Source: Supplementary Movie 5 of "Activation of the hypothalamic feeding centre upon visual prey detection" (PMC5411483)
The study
The authors image neuronal calcium in zebrafish larvae, swimming freely or held in agarose, to ask whether and how visual information about prey reaches the feeding centre of the hypothalamus.

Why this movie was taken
It examines one Gal4 line, gSAIzGFFM119B, which drives the calcium sensor GCaMP6s (brighter when calcium rises) in the pretectal area and several other brain regions. A previously unfed 6 dpf larva is embedded in agarose, with the agarose around the head removed, and a single paramecium swims in the chamber. Epi-fluorescence, greyscale; the methods give 33.33 frames per second for embedded larvae. No clock or scale bar is visible in the frames seen. Left: the larva from above, head up. Right middle: enlarged head with circled measuring regions. Right top: a fluorescence trace for each circle, drawn as the movie plays. Right bottom: colour key (green left pretectum, magenta right pretectum, black left cerebellum, blue right cerebellum).

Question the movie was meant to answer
Does fluorescence in the circled regions change while a paramecium is present, and how does any change relate to the paramecium's position and the larva's eye movements?

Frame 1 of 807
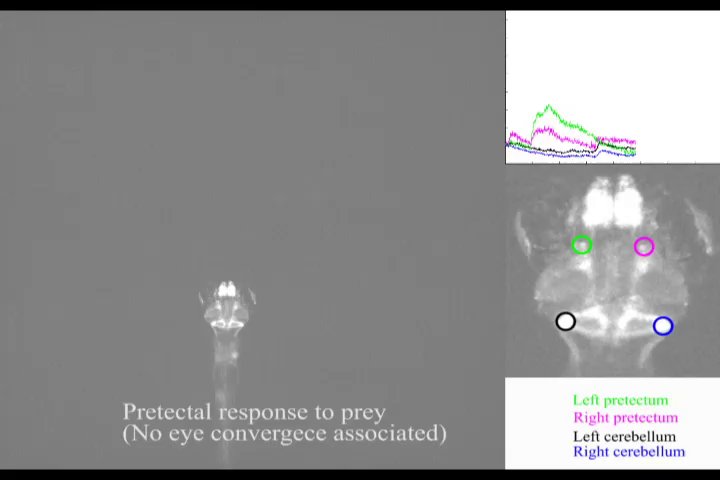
This larva is hunting-age, and its first step in feeding is visual. Retinal ganglion cells in each eye send axons to the opposite side of the brain, reaching the optic tectum and the pretectum just in front of it. In other zebrafish work, one pretectal retinal target responds to small, prey-like moving spots, and hunting usually begins with the eyes converging. The study asks whether such a pathway informs the hypothalamic feeding centre; here, freeing the head from agarose lets the larva see a real paramecium.

GCaMP6s is strongest in the paired forebrain and the cerebellum, with smaller patches in the pretectum. Brightness at one moment mixes expression level with calcium, so only change over time reports activity.

The traces are already partly drawn, so this captioned frame is probably a still from later in the recording, not a resting baseline. They show both pretecta rising together, the left more, then decaying, while the cerebellar signals drift down. If prey drove this, the left bias would suggest stronger input from the right eye. Later both cerebellar regions and the right pretectum step up together, perhaps with a motor event or slight head movement. I cannot make out a paramecium here, and the caption's "no eye convergence" remains to be checked.

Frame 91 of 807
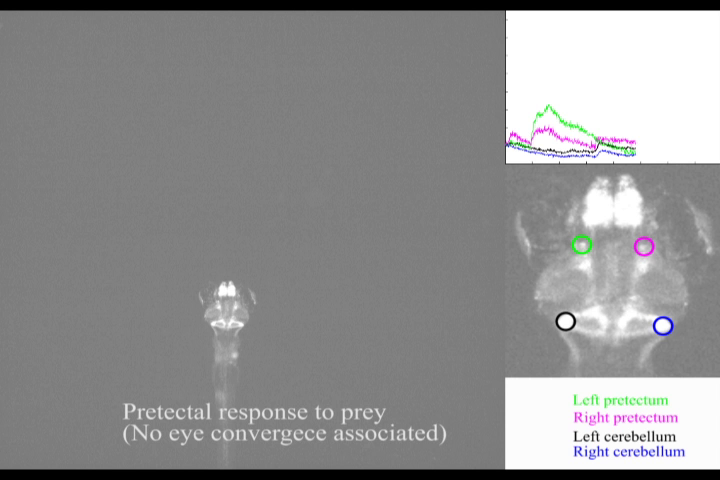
The larva shows no new activity over this interval: the head, eyes and circled regions look the same, and none of the four traces lengthens. Live recording would have extended the traces, so this is almost certainly a held title image. The steadiness therefore says nothing about whether the pretectum is quiet, and it gives no baseline.

The displayed traces do add one point to the earlier note. Before the large joint rise, the right pretectum has a small rise of its own that the left barely shares, so the two sides can be active separately. Because each eye projects to the opposite side of the brain, one possibility is that prey first stimulated the left eye and later the right eye more strongly. Testing that needs the paramecium's path, and no paramecium can be made out yet. Eye convergence also cannot be judged from a held image.

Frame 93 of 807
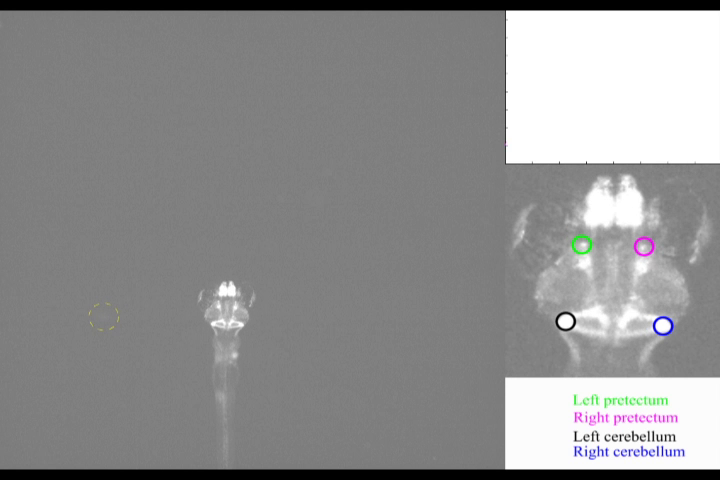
The larva's recorded sequence begins here: the traces are cleared and restart at their origin, so this, not the title still, is the starting point, and no response can be read yet. A dashed ring now marks a spot out to the larva's left, level with the back of its head. It presumably tracks the paramecium, though I cannot make out the animal inside it. Prey there should fall mainly on the left eye, whose ganglion cells cross to the right brain. The small early right pretectal rise in the title traces fits that, making it a prediction to test now.

The eyes differ from the still: both sit rotated the same way, rightward as seen from above. Crossing a cut, this is not a witnessed movement, but it implies a conjugate leftward gaze shift by the still's later time, whereas convergence would turn the eyes toward each other. Such a shift might accompany the late cerebellar step.

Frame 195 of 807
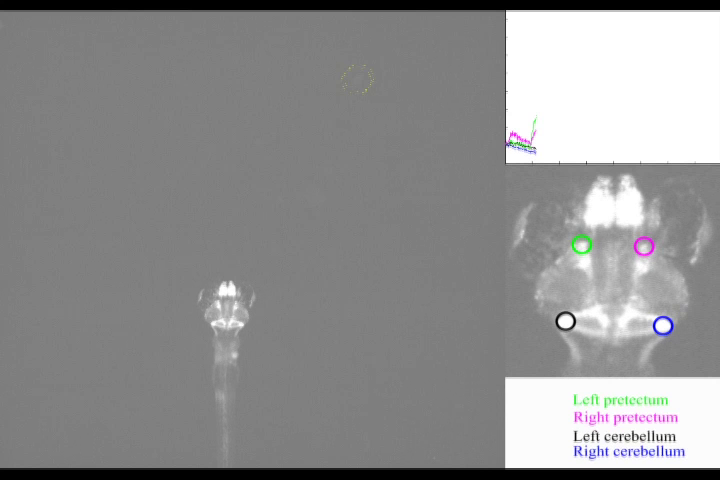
The pretectum responds twice, on different sides, while the paramecium, faintly visible in its ring, swims past the larva. The right pretectum rises first, with prey to the left and behind, while the left barely changes, as expected from crossed retinal input. The right optic tectum, outside the circles, is also brighter and brightens further, so the left eye's signal reaches both targets. A lamp-onset response should not favour one side.

The paramecium then glides across the left eye and over the front of the head, emerging at the snout, yet the right pretectal signal keeps decaying and the left stays flat. From about frame 176 both pretecta climb steeply, the left about three times as much. Prey direction had by then been steady at 25-30 degrees right of the midline for some 15 frames, while its distance grew to nearly three head widths. Side and proximity alone therefore do not drive these cells; perhaps the receding prey shrank to a preferred image size, or sensor lag delayed the response. The right-side rise may reflect frontal overlap between the eyes or commissural input.

Both cerebellar signals only sink slowly, probably from bleaching, arguing against head movement or a lamp change. The eyes hold their rotation without converging, so this pretectal rise does not require it.

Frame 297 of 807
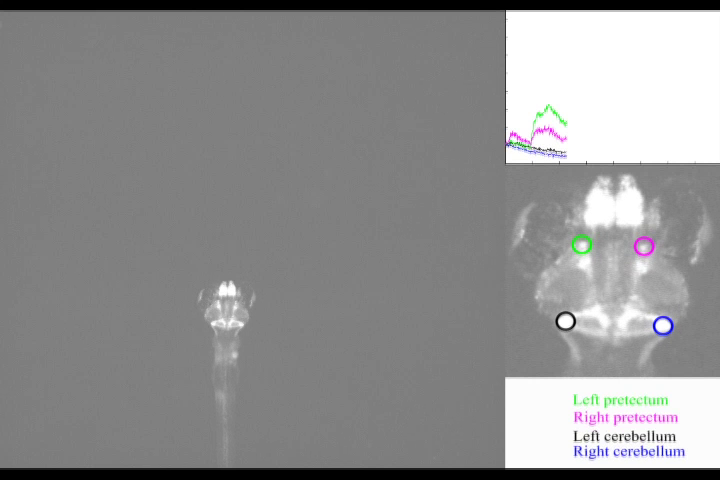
The pretectal response peaks and then subsides, and the left side stays clearly stronger. The ringed paramecium keeps moving forward and to the right until its ring leaves the imaged area near frame 207. The left pretectum nevertheless pauses only briefly before climbing again to its maximum about 30 frames later, while the right levels off lower. Both then fall together, without yet returning to their starting levels.

GCaMP6s reports calcium with a lag and decays slowly, so some signal should outlast the firing. A renewed climb, however, suggests that calcium was still entering these cells. A small patch in the left optic tectum brightens from about frame 245, as the pretectum starts down. The tectum maps visual space and receives the opposite eye, so the right eye probably still saw the paramecium beyond the camera's view, although recurrent activity remains possible. The pretectal decline would then mean that prey moved to a less effective position or distance, or that the cells adapted, rather than that prey became invisible.

The eyes hold their positions without converging, and the cerebellar traces keep sinking smoothly. The pretectum thus goes through a whole rise and the start of its decay with no visible hunting movement, consistent with a sensory rather than a motor signal.

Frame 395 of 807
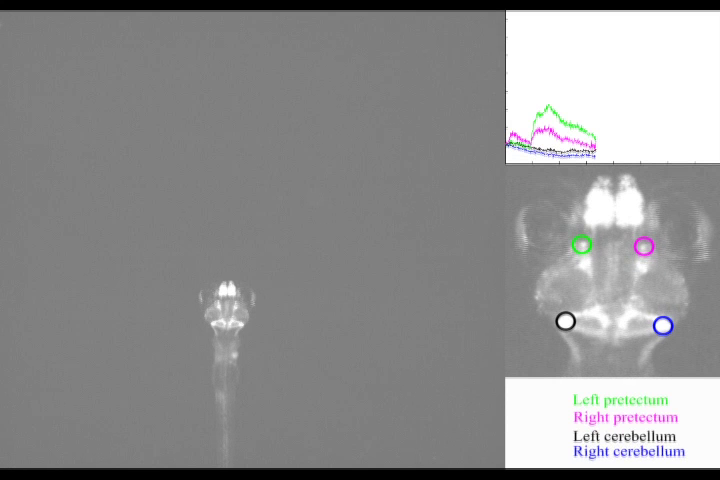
The pretectum keeps winding down with no paramecium in view. The left side decays in stages, easing into a shoulder before falling further, and remains above its starting level. The right has dropped slightly below its own, probably through bleaching. A single burst of calcium being cleared would decay more smoothly, so weak continuing input is plausible. During the shoulder, small patches brighten in both optic tecta, which fits some visual input, though with no prey in view its source is unknown.

The larva then moves its eyes. They hold their rightward rotation almost throughout, and only at the end do both outlines double into a comb, caught mid-movement between two interlaced fields. Such speed suggests a saccade. Both eyes seem to turn leftward together, as the title still predicted, rather than toward each other, but the blended image hides where they will stop.

The pretectal rise therefore came well before this movement and cannot result from it. The cerebellar traces have stopped sinking and run nearly level, with no clear step yet; GCaMP6s lag means any movement-related rise should appear next.

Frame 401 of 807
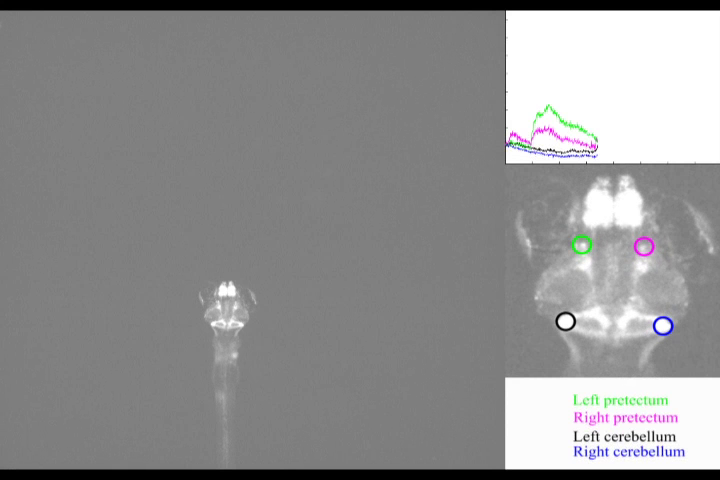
The larva completes a conjugate saccade: both eyes swing leftward together through about 35-40 degrees, most of it within four movie frames, then hold. The outer rims of the two eyes now slant the same way, the left eye turned outward and the right eye toward the nose. This settles the earlier doubt, since convergence would turn both noseward. In vertebrates, abducens motor neurons pull one eye outward while internuclear neurons recruit the other eye's inward-pulling muscle, and hindbrain circuits hold the new position. That machinery probably acts here but is not imaged.

The head moves too, shifting slightly left and tailward by under 1% of its width, so the larva may also have tried to move its body. Other work finds that conjugate saccades usually come with a swim bout, though large ones in tethered larvae usually do not [PMC7618497]. The paramecium was last seen leaving ahead and to the right, so a leftward shift does not look like pursuit; a spontaneous saccade is likelier.

The left pretectum shows no renewed climb. The left cerebellar and right pretectal traces turn up at their tips. This fits the predicted movement signal, but the head shift and the moving right eye could also change what the circles sample.

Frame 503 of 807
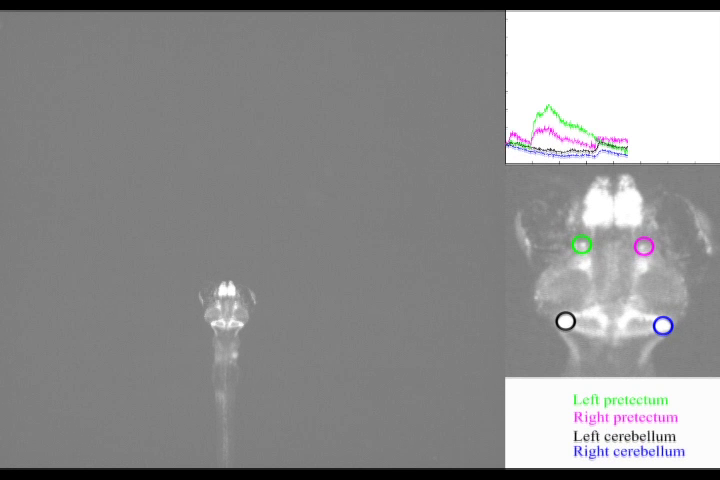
The cerebellar signals step up around the saccade, as predicted. The left jumps as the eyes shift, the right climbs slightly later and more gently, and both then sink slowly, like calcium transients being cleared. In larval zebrafish, the output of most Purkinje cells is strongly driven by tail and eye movement [PMC6374073], so a copy of the eye command, or an attempted tail movement, could drive these cells. The head shift seen at the saccade only partly reverses, however, so displacement of this bright tissue under the circles may add to the step.

The right pretectum also steps up, but then holds a plateau while the eyes keep their leftward position. A brief burst should decay, so this could be sustained visual or eye-position input, background light from the noseward-turned right eye, or the head resting slightly to the left of where it was. The left pretectum simply continues falling, now below the right.

The left optic tectum brightens over the next 30 or so frames, with a smaller rise on the right, although no paramecium is in view. The eye movement may have swept the scene across the retina or brought distant prey into a new part of it. No convergence follows. The larva thus shows two patterns: a large bilateral pretectal rise without an eye movement, and a cerebellar step with one.

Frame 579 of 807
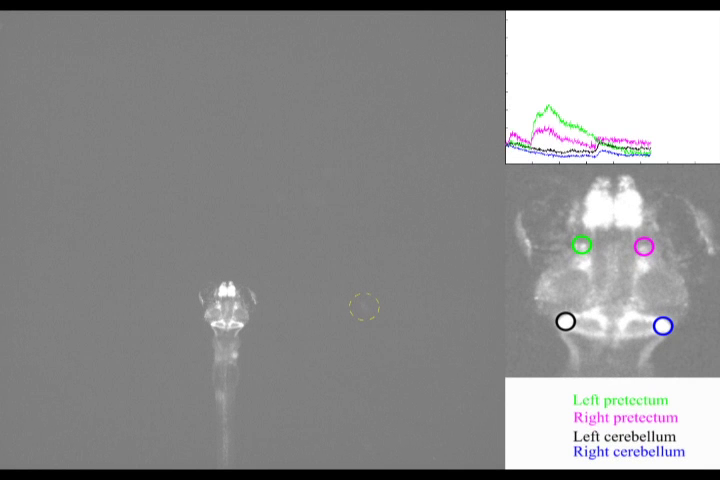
The larva sees the returning paramecium: its left optic tectum brightens strongly, yet the left pretectum does not respond so far. The tectal patch starts to grow at about frame 529, just before the ring reappears far behind and to the right at 539, and gains about 30% over background as prey advances to the level of the head. Crossed input from the right eye explains the side, and the early start shows that the larva can see prey beyond the camera's view.

The left pretectal signal meanwhile finishes falling and flattens near the right cerebellar trace, below its own starting level, probably because of bleaching. Prey being too far to see, or simple sensor lag, therefore cannot explain its silence. The strong response came with prey ahead and to the right, and this prey lies to the side or behind, on a different part of the retina. In other work the pretectum has its own map, with its front part preferring prey near the midline [PMC7561350]; these circles may sample such cells. Adaptation after the first response is another possibility, so the prey's move forward will be informative.

The right pretectum's plateau is slowly sagging, which weakens the case for constant eye-position input, though bleaching may explain the slope. The eyes hold their leftward position without converging, but in the last frames the whole head jerks slightly tailward, perhaps an attempted swim.

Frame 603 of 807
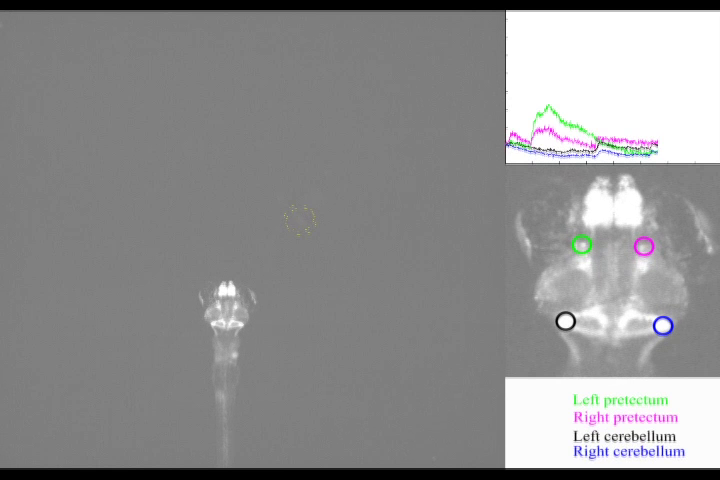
The left tectum tracks the paramecium forward while the left pretectum stays nearly silent. The ring travels from beside the head to about 45 degrees right of the snout, and at the end of that path the active patch begins to spread toward the front of the left tectum. The tectum maps frontal space at its front end, so this is the expected shift for prey moving toward the midline. The left pretectal trace remains near the right cerebellar trace with at most a slight lift, and the right pretectum stays level.

Visible prey on the right is therefore not sufficient for these pretectal cells. The eyes keep their leftward post-saccade position, so the same place in the chamber now projects to a different part of each retina. Direction, distance, adaptation or a state change could matter, and the latest approach may not yet have registered in GCaMP6s.

Both cerebellar signals step up together at about frame 580, just as the head's small tailward jerk reverses, and then ease down. No saccade or convergence accompanies this, so an attempted swim against the agarose is a plausible cause. The head does not return quite to its old position, so part of the step may be displacement rather than calcium.

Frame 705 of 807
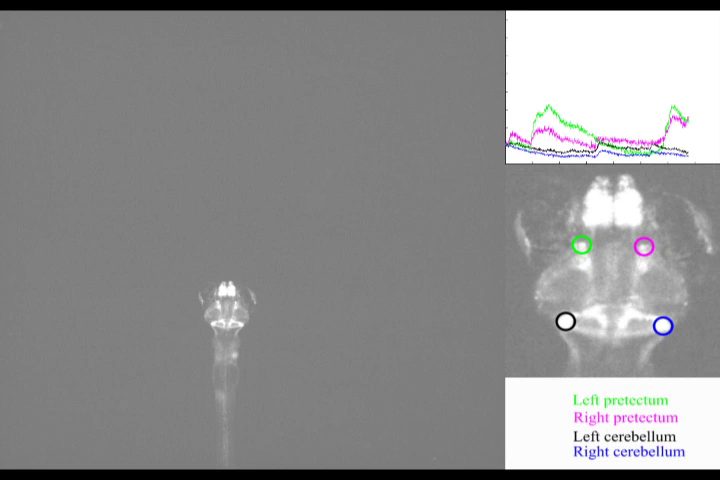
The pretectum responds again on both sides as the paramecium crosses the frontal field. Both signals begin to creep up at about frames 605-613, when prey is still 20-40 degrees to the right, and climb steeply from about 623, when it is nearly straight ahead and between two and three head widths away. They keep rising as it moves farther off and slightly left, and peak about when the ring leaves view. The left gains nearly twice as much as the right, a smaller bias than the threefold one of the first response.

The left tectum leads: its front end brightens from about 599, and the tectal patch fades as the pretectum climbs. The order fits prey passing from lateral to frontal retina, and shows that the left pretectum was not lastingly adapted during its silence. The steep climb came with prey roughly 20 degrees further left than in the first response, whereas gaze had shifted nearly 40 degrees. Retina-centred tuning is therefore possible, but so is a broad frontal preference in head coordinates. The left eye's frontal view probably strengthens the right pretectum.

Both cerebellar signals sink through the climb and the head stays still, so with no saccade or convergence the response again looks visual rather than motor. After the peak both pretecta fall, and the right turns sharply up again at the end.

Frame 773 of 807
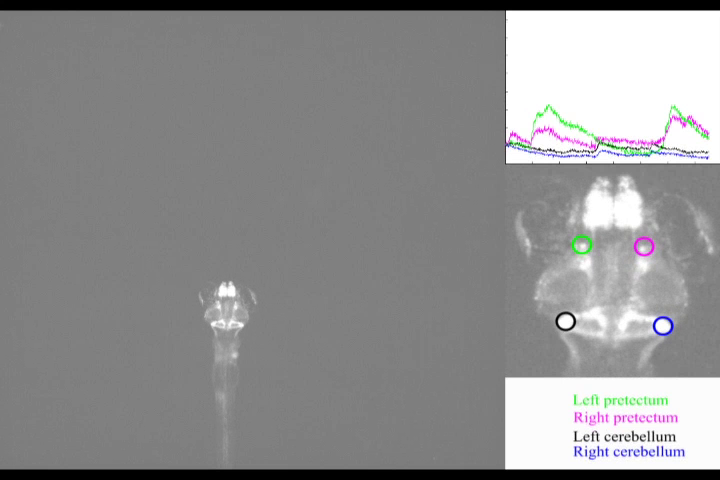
The pretectal response wanes, but the right side revives on the way down. Some 50 frames after the peak, the right pretectum has jumped almost back to its earlier maximum, and it holds there briefly, while the left shows little more than a pause and keeps falling. The right therefore moves slightly above the left before both decay together, still well above their levels before this response.

The paramecium left view ahead and slightly left, so continued leftward travel would increasingly favour the left eye and, through crossed input, the right pretectum. The revival fits that, but with no prey in view and no clear patch in the right tectum, recurrent activity is an alternative. The subsequent decline fits prey receding, adaptation and slow GCaMP6s decay about equally well.

The eyes keep their leftward position without converging, the head stays still and neither cerebellar signal steps up around the revival, so a movement-driven origin is unlikely. The larva again shows a pretectal response without visible hunting movement. Only in the last frame does the head jerk slightly tailward, as it did when prey was at the larva's side.

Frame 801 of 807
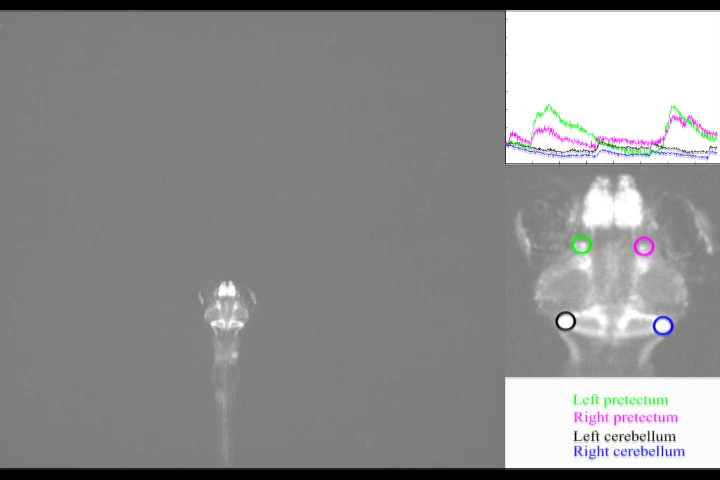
The larva makes a small movement, and the cerebellar signals step up with it as the pretectal response runs down. At about frame 773 the whole head jerks tailward by less than 1% of its width and largely recovers within a few frames. Both cerebellar signals step up at the same moment and then hold to the end of the interval, while both eyes keep their leftward position without converging. This qualifies the earlier link to the saccade: the cerebellar signals can rise without an eye movement, probably with an attempted swim held back by the agarose. Because a little displacement remains, part of the step may come from bright tissue shifting under the circles, but the signals do not spike and recover as the jerk does.

The right optic tectum brightens just after the jerk, from about frame 777, and stays bright, with no such rise on the left. Crossed input points to the left eye, so prey may have returned on the left beyond the camera's view, though self-induced image motion is an alternative.

The pretectum continues its decay and then levels off, the right slightly above the left and both still above their pre-response levels. Overall, the two large pretectal rises accompanied prey in the frontal field and needed no convergence, whereas the cerebellar steps accompanied movements.

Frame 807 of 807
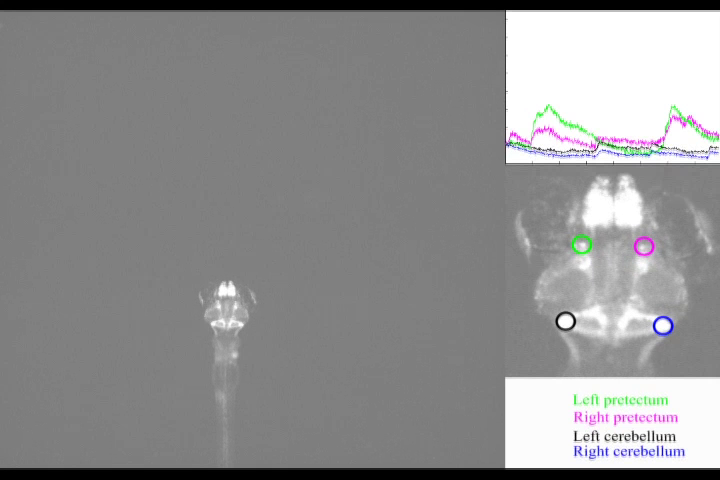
The larva shows no further change as the recording ends. The pretectal signals stay where they had levelled off, the right slightly above the left, the cerebellar signals hold their late step, and the eyes keep their leftward position. The traces gain almost nothing, so whether the cerebellar rise would have decayed like a brief calcium transient remains open, as does its cause.

The caption's "no eye convergence" holds through the views examined: both large pretectal rises occurred without it, and the one clear eye movement was a conjugate saccade after the first rise. The pretectal cells therefore behave like a visual stage that can detect prey without the larva starting a visible hunt. Prey position mattered, since nearby or lateral passes often gave little response, but one animal and one paramecium cannot define a receptive field. Nor does this movie show whether the signal reaches the hypothalamus, which was not measured here.

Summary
In zebrafish, ganglion cells of each eye project to the opposite tectum and pretectum, which can signal small moving targets. GCaMP6s reports calcium here with a lag. No clock is visible, so I give frame numbers. After a held title image, recording starts near frame 93. With the ringed paramecium to the left, the right tectum is active and the right pretectum rises slightly. The paramecium then crosses the left eye and the front of the head with little further pretectal response. From about 176, with prey ahead and right, both pretecta climb, the left about three times as much, peaking near 235. They decay in stages after prey leaves view. A conjugate leftward saccade of about 35-40 degrees at 393-401 comes with a slight head shift and with cerebellar and right pretectal steps. From about 529 the left tectum responds as prey returns behind and to the right, while the left pretectum stays silent. Near 580 the head jerks and both cerebellar signals step up. From about 605, steeply from 623, both pretecta rise as prey crosses the frontal field, peaking near 653, the left rising nearly twice as much. The right revives near 704. Another head jerk and cerebellar step come at 773, followed by a right tectal rise.

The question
Partly answered. Pretectal fluorescence clearly changes in the prey's presence: two large bilateral rises begin with the paramecium in the frontal field, two to three head widths away. The cerebellar signals show no matching rise and the head is still, which argues against lamp changes or motion. Neither proximity nor side alone suffices: the pass over the head and the right-side approach at 539-603 evoke little, and during the latter the left tectum shows that the larva saw the prey. Neither rise needs eye convergence or a saccade; the only saccade follows the first rise. In the companion Supplementary Movie 4, captioned "Eyes converged", both cerebellar signals rise with the pretectal ones, a contrast that fits a sensory response here without a hunting command. One larva, two large responses and no prey-free control cannot establish causation or a receptive field.

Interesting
First, tectum and pretectum dissociate: the left tectum follows prey from side to front, and the left pretectum joins only when prey is frontal. In other work the front of the pretectum prefers central prey [PMC7561350]. Prey direction at the steep climbs differed by about 20 degrees, and gaze by nearly 40, so head- and retina-centred tuning remain open. Confidence is moderate for the dissociation, low for the reference frame. Small spots at controlled positions and sizes, with eye tracking, would test both.

Second, the right pretectum steps up at the saccade and holds a slowly sagging plateau (401-579). It could carry eye-position or altered visual input, or reflect the noseward-turned eye and a lasting slight head displacement. Motion-corrected two-photon imaging during spontaneous saccades, in darkness and in light, would separate these.

Third, all three cerebellar steps (about 400, 580 and 773) coincide with small head movements, two of them without a saccade. Attempted swimming is plausible, since most larval Purkinje cells carry tail and eye signals [PMC6374073]. Confidence is high for the movements, moderate that calcium rather than displacement explains the steps. Recording motor nerves or freeing the tail during imaging would test it.

